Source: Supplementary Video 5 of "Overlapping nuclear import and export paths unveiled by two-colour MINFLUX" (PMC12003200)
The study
The authors use high-precision 3D single-molecule localization and tracking to study how transport proteins and cargo bind to and pass through nuclear pore complexes in digitonin-permeabilized, unfixed human U2OS cells carrying NUP96-mEGFP.

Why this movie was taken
It is raw data used to map where the import receptor importin β1 (Imp β1) binds. Cells were incubated for 10 min with 0.5 µM purified Imp β1 fused to the photoactivatable protein mEosEM, then washed to remove unbound protein. The bottom of a nucleus is imaged by widefield 3D astigmatism microscopy. Constant 408 nm light photoconverts mEosEM to its red form, which is excited at 561 nm; the grey signal is this red emission. A deformable mirror adds astigmatism, so the ellipticity of a spot depends on its depth. Single panel, 70 ms per frame, about 7 s in total, a short excerpt of a much longer acquisition. No scale bar or clock is visible in the frames seen; the cameras used gave 120 or 138 nm pixels, which one here is not stated.

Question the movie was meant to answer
Where and when does fluorescence from Imp β1-mEosEM appear at the nuclear envelope under constant activating light, and how does it behave over time?

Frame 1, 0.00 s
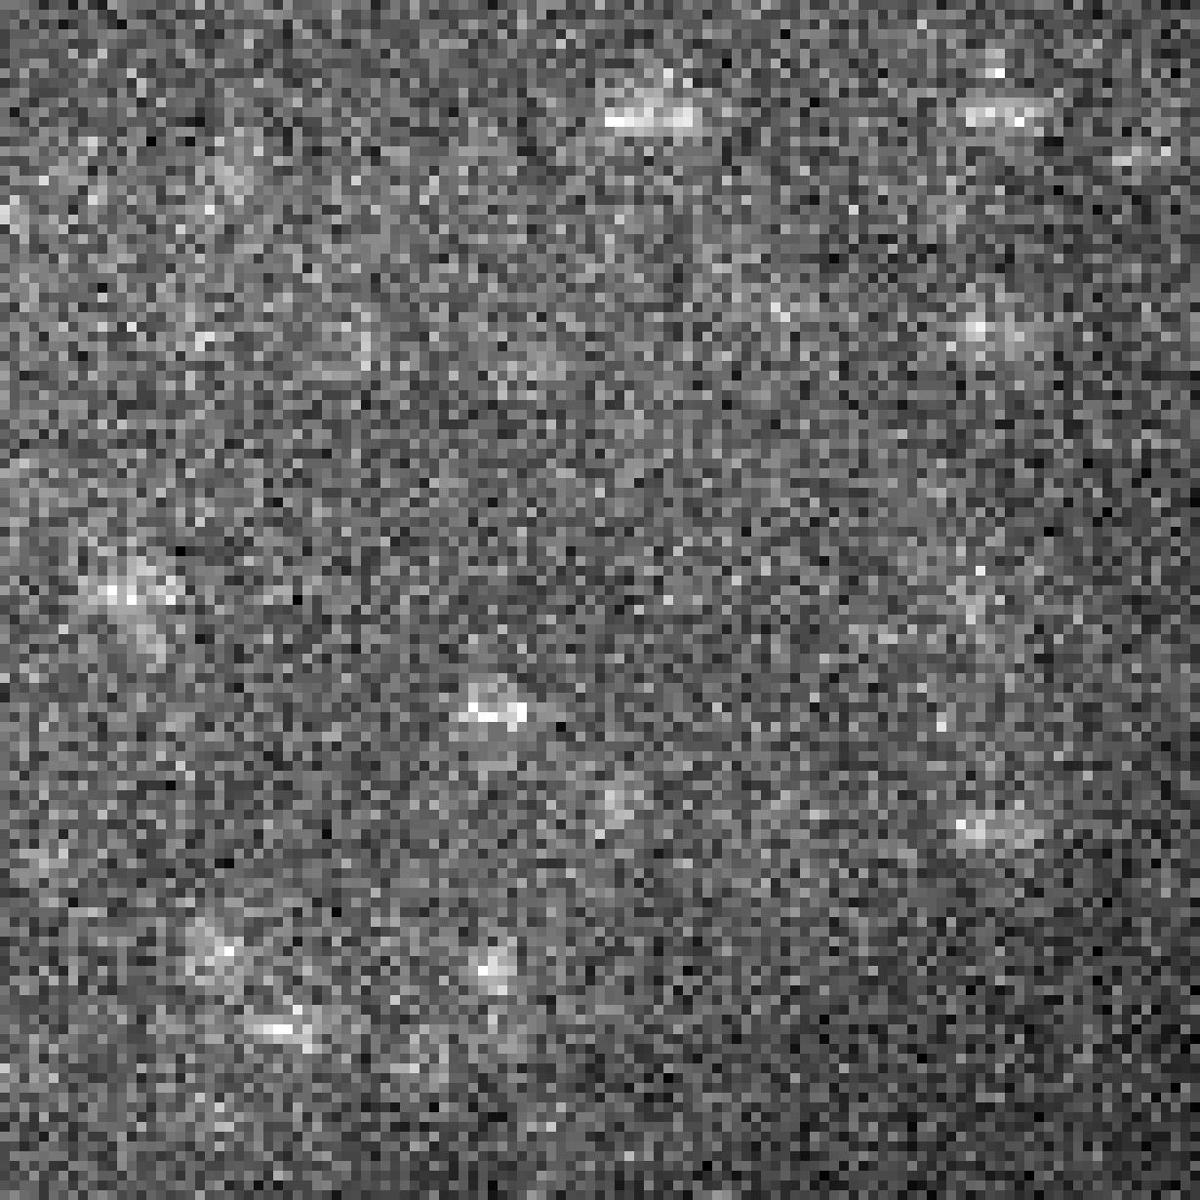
Importin β1 carries cargo into the nucleus by binding the phenylalanine-glycine (FG) repeats of the nucleoporins that fill each nuclear pore complex, and RanGTP normally strips it from cargo on the nuclear side. Digitonin opens the plasma membrane but leaves the nuclear envelope and its pores intact, so soluble factors, Ran included, largely wash out. In similar permeabilized HeLa cells without RanGTP, importin β stays on pores for minutes (PMC4375889). Importin β1-mEosEM added and then rinsed away should therefore persist mainly where it is held tightly, probably on FG repeats. The 408 nm light converts a few mEosEM molecules at a time, so the experiment samples a crowded bound population one molecule after another.

At this moment roughly a dozen importin β1 molecules, or small groups, are converted and emitting, most of them scattered singly across the hazy area that probably marks the nucleus. A few sideways-stretched ones high in the field appear to lie at or beyond its edge, so they need not be at pores. Each has stayed put long enough to build a compact spot within 70 ms, which freely diffusing protein would mostly blur out. Stretched and rounder spots are consistent with molecules at different depths. The haze probably comes from out-of-focus importin and cell background, and the dark corner probably lies outside the nucleus. NUP96-mEGFP is not shown, so assigning spots to pores remains an inference.

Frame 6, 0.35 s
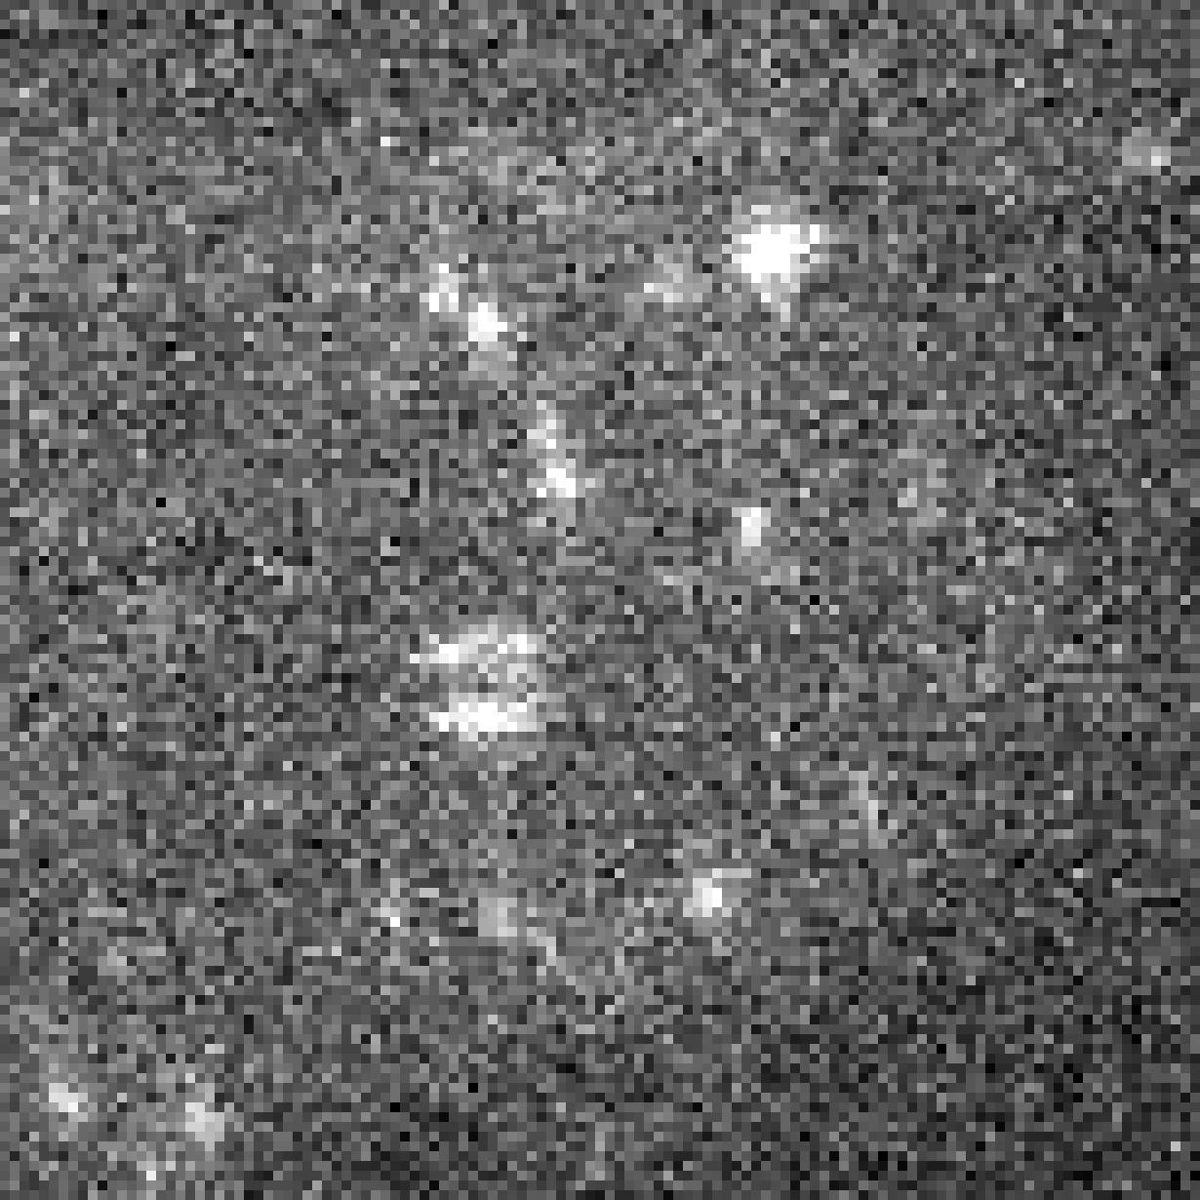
Over these 0.35 s the visible importin β1 population turns over almost completely: most earlier emitters go dark while others light up. Because free protein was washed away, this mainly reflects mEosEM photoconversion, blinking and bleaching rather than waves of binding.

Several emitters hold position for two to five frames, roughly 140–350 ms, before vanishing or through to now. That fits importin held at fixed sites, probably on FG repeats in pores, although small movements within a pore would not show. A faint emitter near the upper right corner keeps its place in all six frames, but it lies beyond the haze that outlines the nucleus, so it is a poor guide to pore binding.

Light also returns to sites that had gone dark, including one in the central area after about two frames. Either the same mEosEM recovered, or another importin at that pore was converted. In the bright parallel pair nearby, the lower band sits at a sideways-stretched site that has emitted since 0.14 s, while the upper one is new. They are therefore probably two molecules, although one strongly defocused emitter is not excluded.

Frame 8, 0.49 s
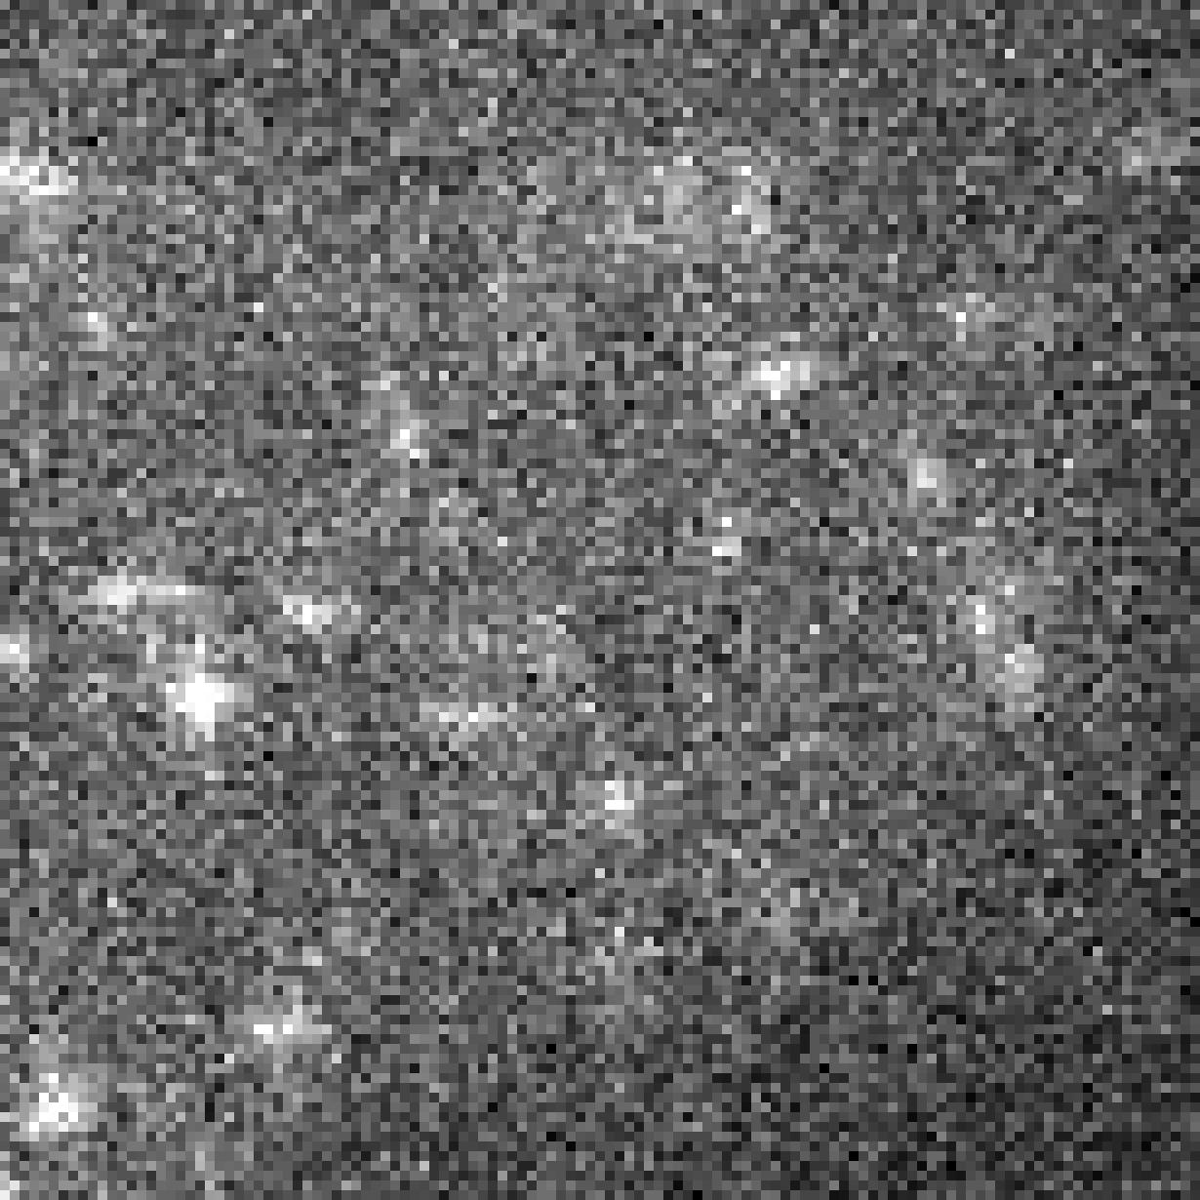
The bound importin β1 population is still being sampled a few molecules at a time, with no sign of a net wave of binding or release. By 0.42 s the brightest emitter and the line of nearby spots had gone dark, and by 0.49 s other molecules light up elsewhere, including a bright one at a site with no clear spot in the two preceding frames. Such abrupt switching fits single mEosEM molecules converting, blinking or bleaching, though unbinding could also end a signal.

A minority persists. One emitter holds its site across all three frames, and two that appear at 0.42 s remain in nearly the same places at 0.49 s. Those importins therefore stay confined for at least about 140 ms, probably on FG repeats.

In the parallel pair, one band dims first while the other stays bright, and then both become faint. This favours two independently emitting molecules, but a single defocused one changing depth remains possible.

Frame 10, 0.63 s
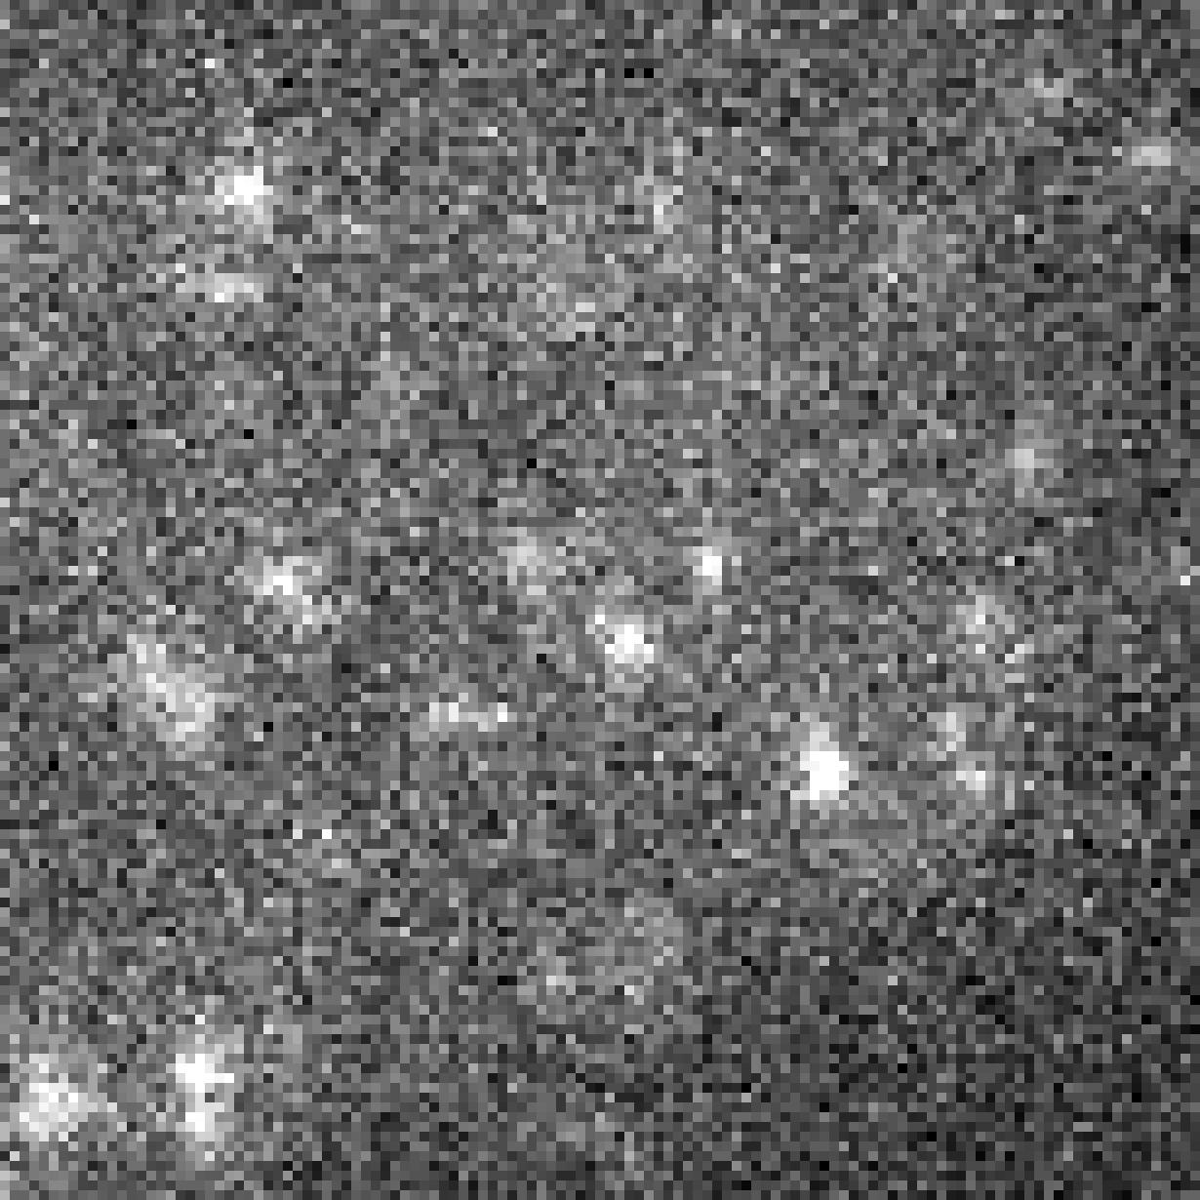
Importin β1 is still being revealed molecule by molecule, and several bound molecules now persist between frames. Three that lit up by 0.56 s, including the brightest, keep their sites at 0.63 s. A horizontally stretched emitter, another near one corner and a faint one near the nuclear edge hold position across all three frames, so they stay confined for at least 140 ms, probably on FG repeats. Others shine for only one frame, through photophysics or release.

The bright molecule that appeared at 0.49 s stays fixed at 0.56 s, then gives way to a dimmer, diagonal patch. It may have moved, but a second mEosEM lighting up nearby while the first fades is at least as likely.

Some emitters are stretched horizontally and others vertically, including the brightest one. This suggests molecules on opposite sides of the focal plane, perhaps because the envelope is uneven, though overlapping neighbours could also elongate a spot.

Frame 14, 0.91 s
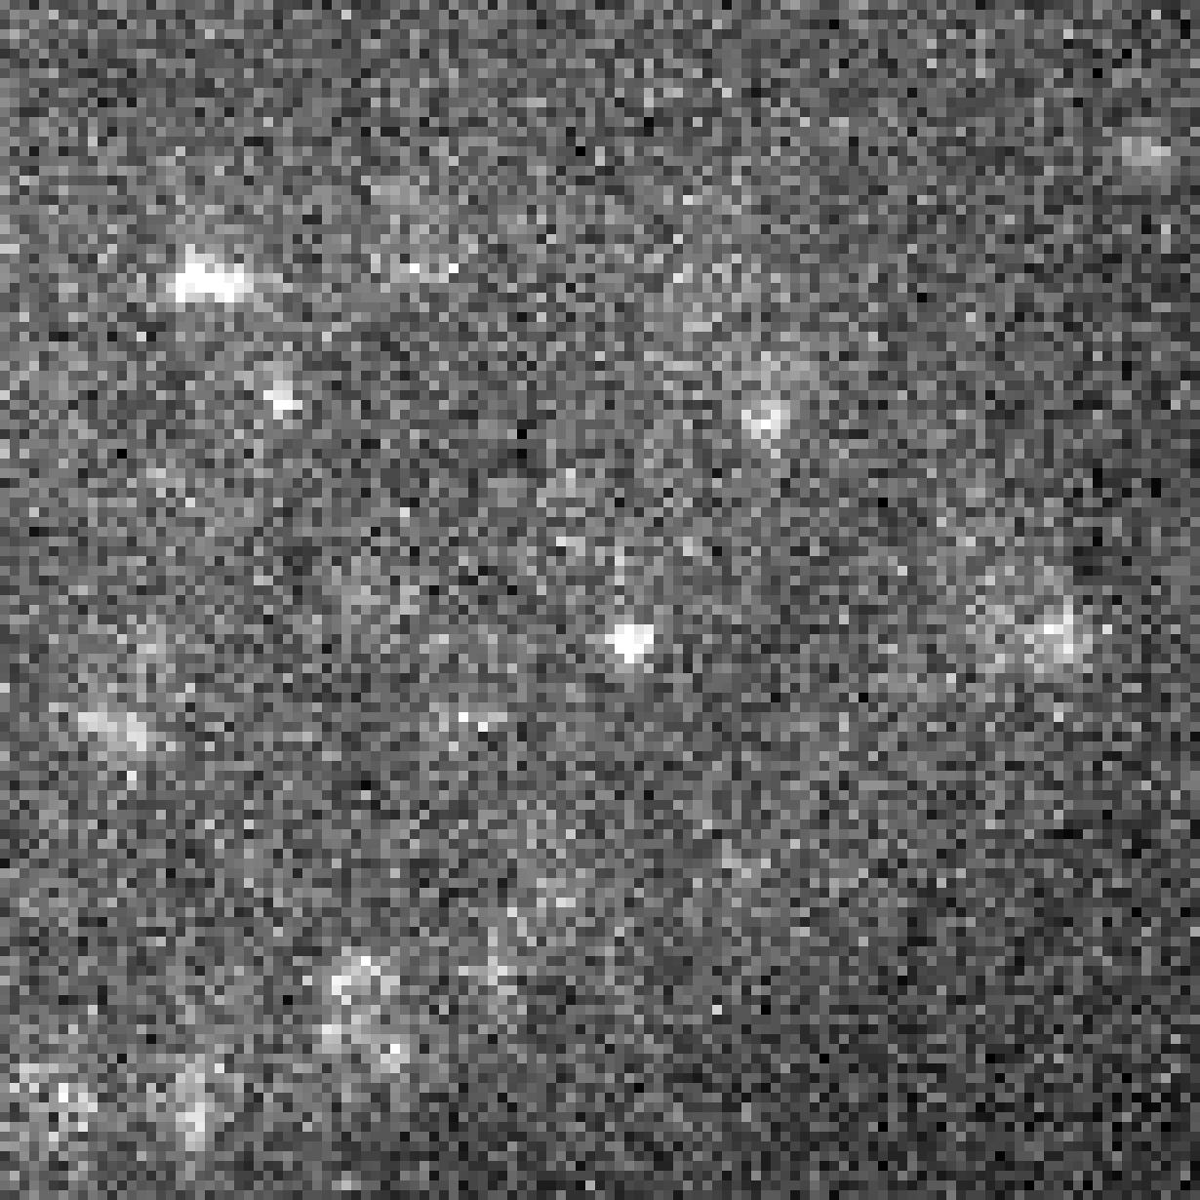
Importin β1 stays bound at fixed places while its mEosEM tags switch on and off, which is clearest where light returns to a site. A horizontally stretched emitter left of the central one goes dark for two frames and reappears by 0.84 s in the same place with the same elongation, hence at similar depth. A site higher up is lost at 0.77 s, returns faintly at 0.84 s and is bright now. Blinking of one retained molecule fits, as does conversion of another importin at the same or a neighbouring pore.

The central importin holds its site in all five frames, confined for at least 280 ms. The faint emitter near the upper right corner also persists, but outside the apparent nucleus. The former brightest emitter dims and is gone by 0.77 s. Fewer emitters at 0.77 s is probably chance switching.

Near the lower edge, signal appears at one spot and then farther inward. Separate molecules lighting in turn are likelier than one travelling.

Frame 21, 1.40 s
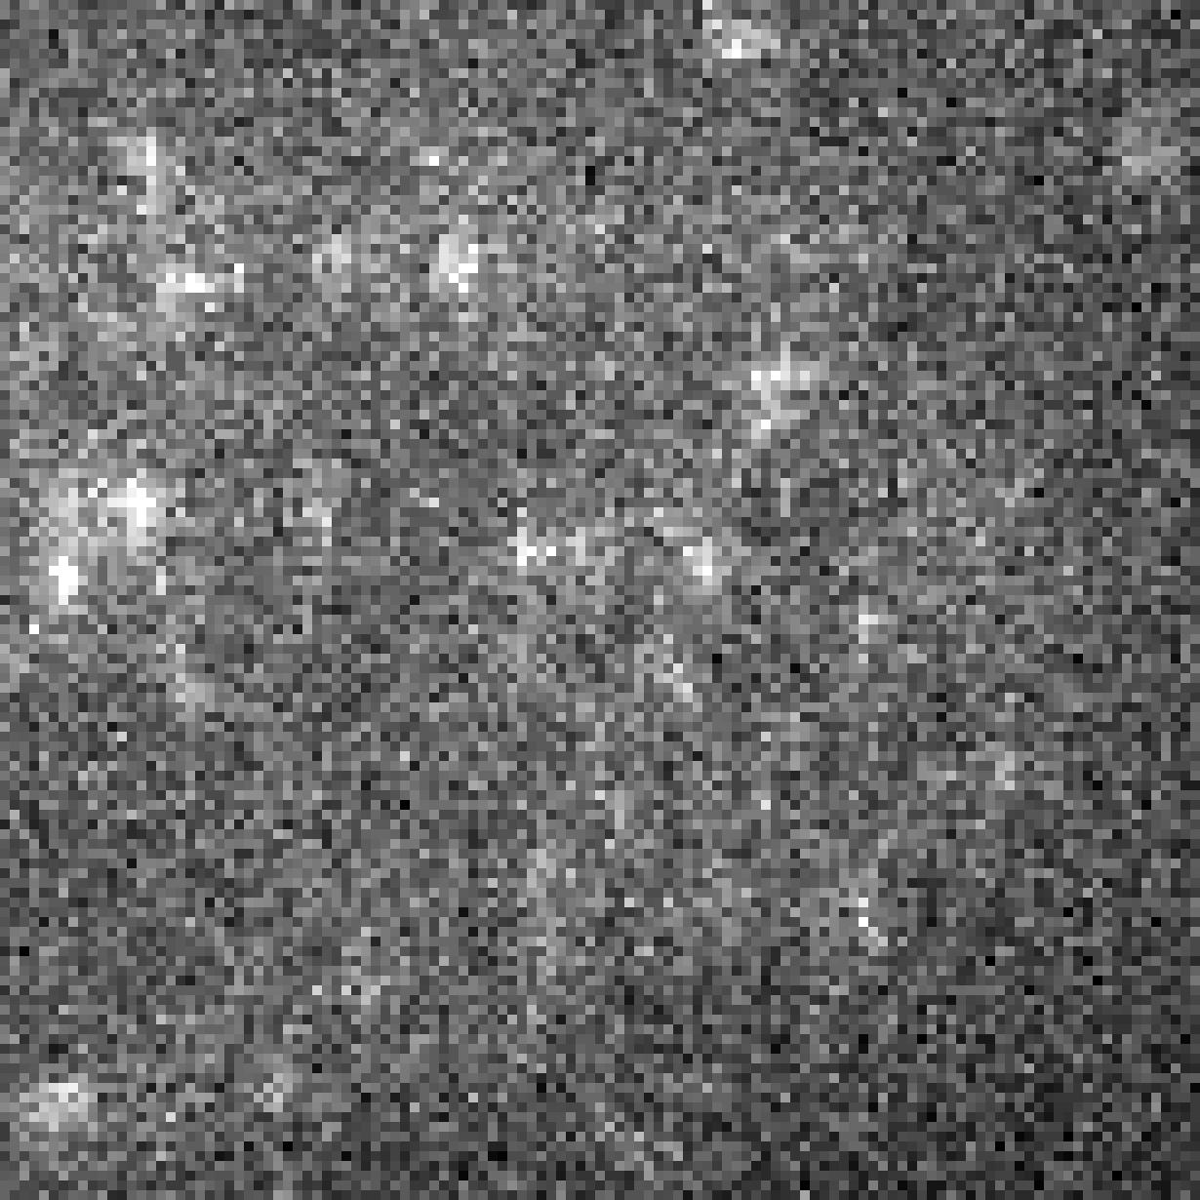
Some importin β1 stays bound for close to half a second, much longer than the millisecond-scale pore passages reported for transport cargo (PMC13343124). Long stays are expected here, because without RanGTP importin β remains on pores for minutes in similar cells (PMC4375889). The sideways-stretched emitter near the upper left is seen throughout from 0.91 to 1.40 s, bright until 1.05 s and then dimmer, with the same position and elongation. It fits a molecule held tightly in a pore, or successive neighbours converting at one site. The faint emitter near the upper right corner also persists, but outside the apparent nucleus. The central importin keeps its place to 1.26 s, a stay of about 0.7 s since it lit, then goes dark. Weak light nearly a micrometre away by 1.33 s is probably another molecule.

Two sites also relight. One at the left, lit from 1.05 to 1.19 s, is dark at 1.26 and 1.33 s and returns now; one above the central importin shines at 1.05 s, is lost at 1.12 s and is bright again at 1.26–1.33 s. Recurrence at the same spots supports stable binding sites, whether through blinking or several importins per pore. Such persistence gives only a minimum residence time, because bleaching can end the signal first.

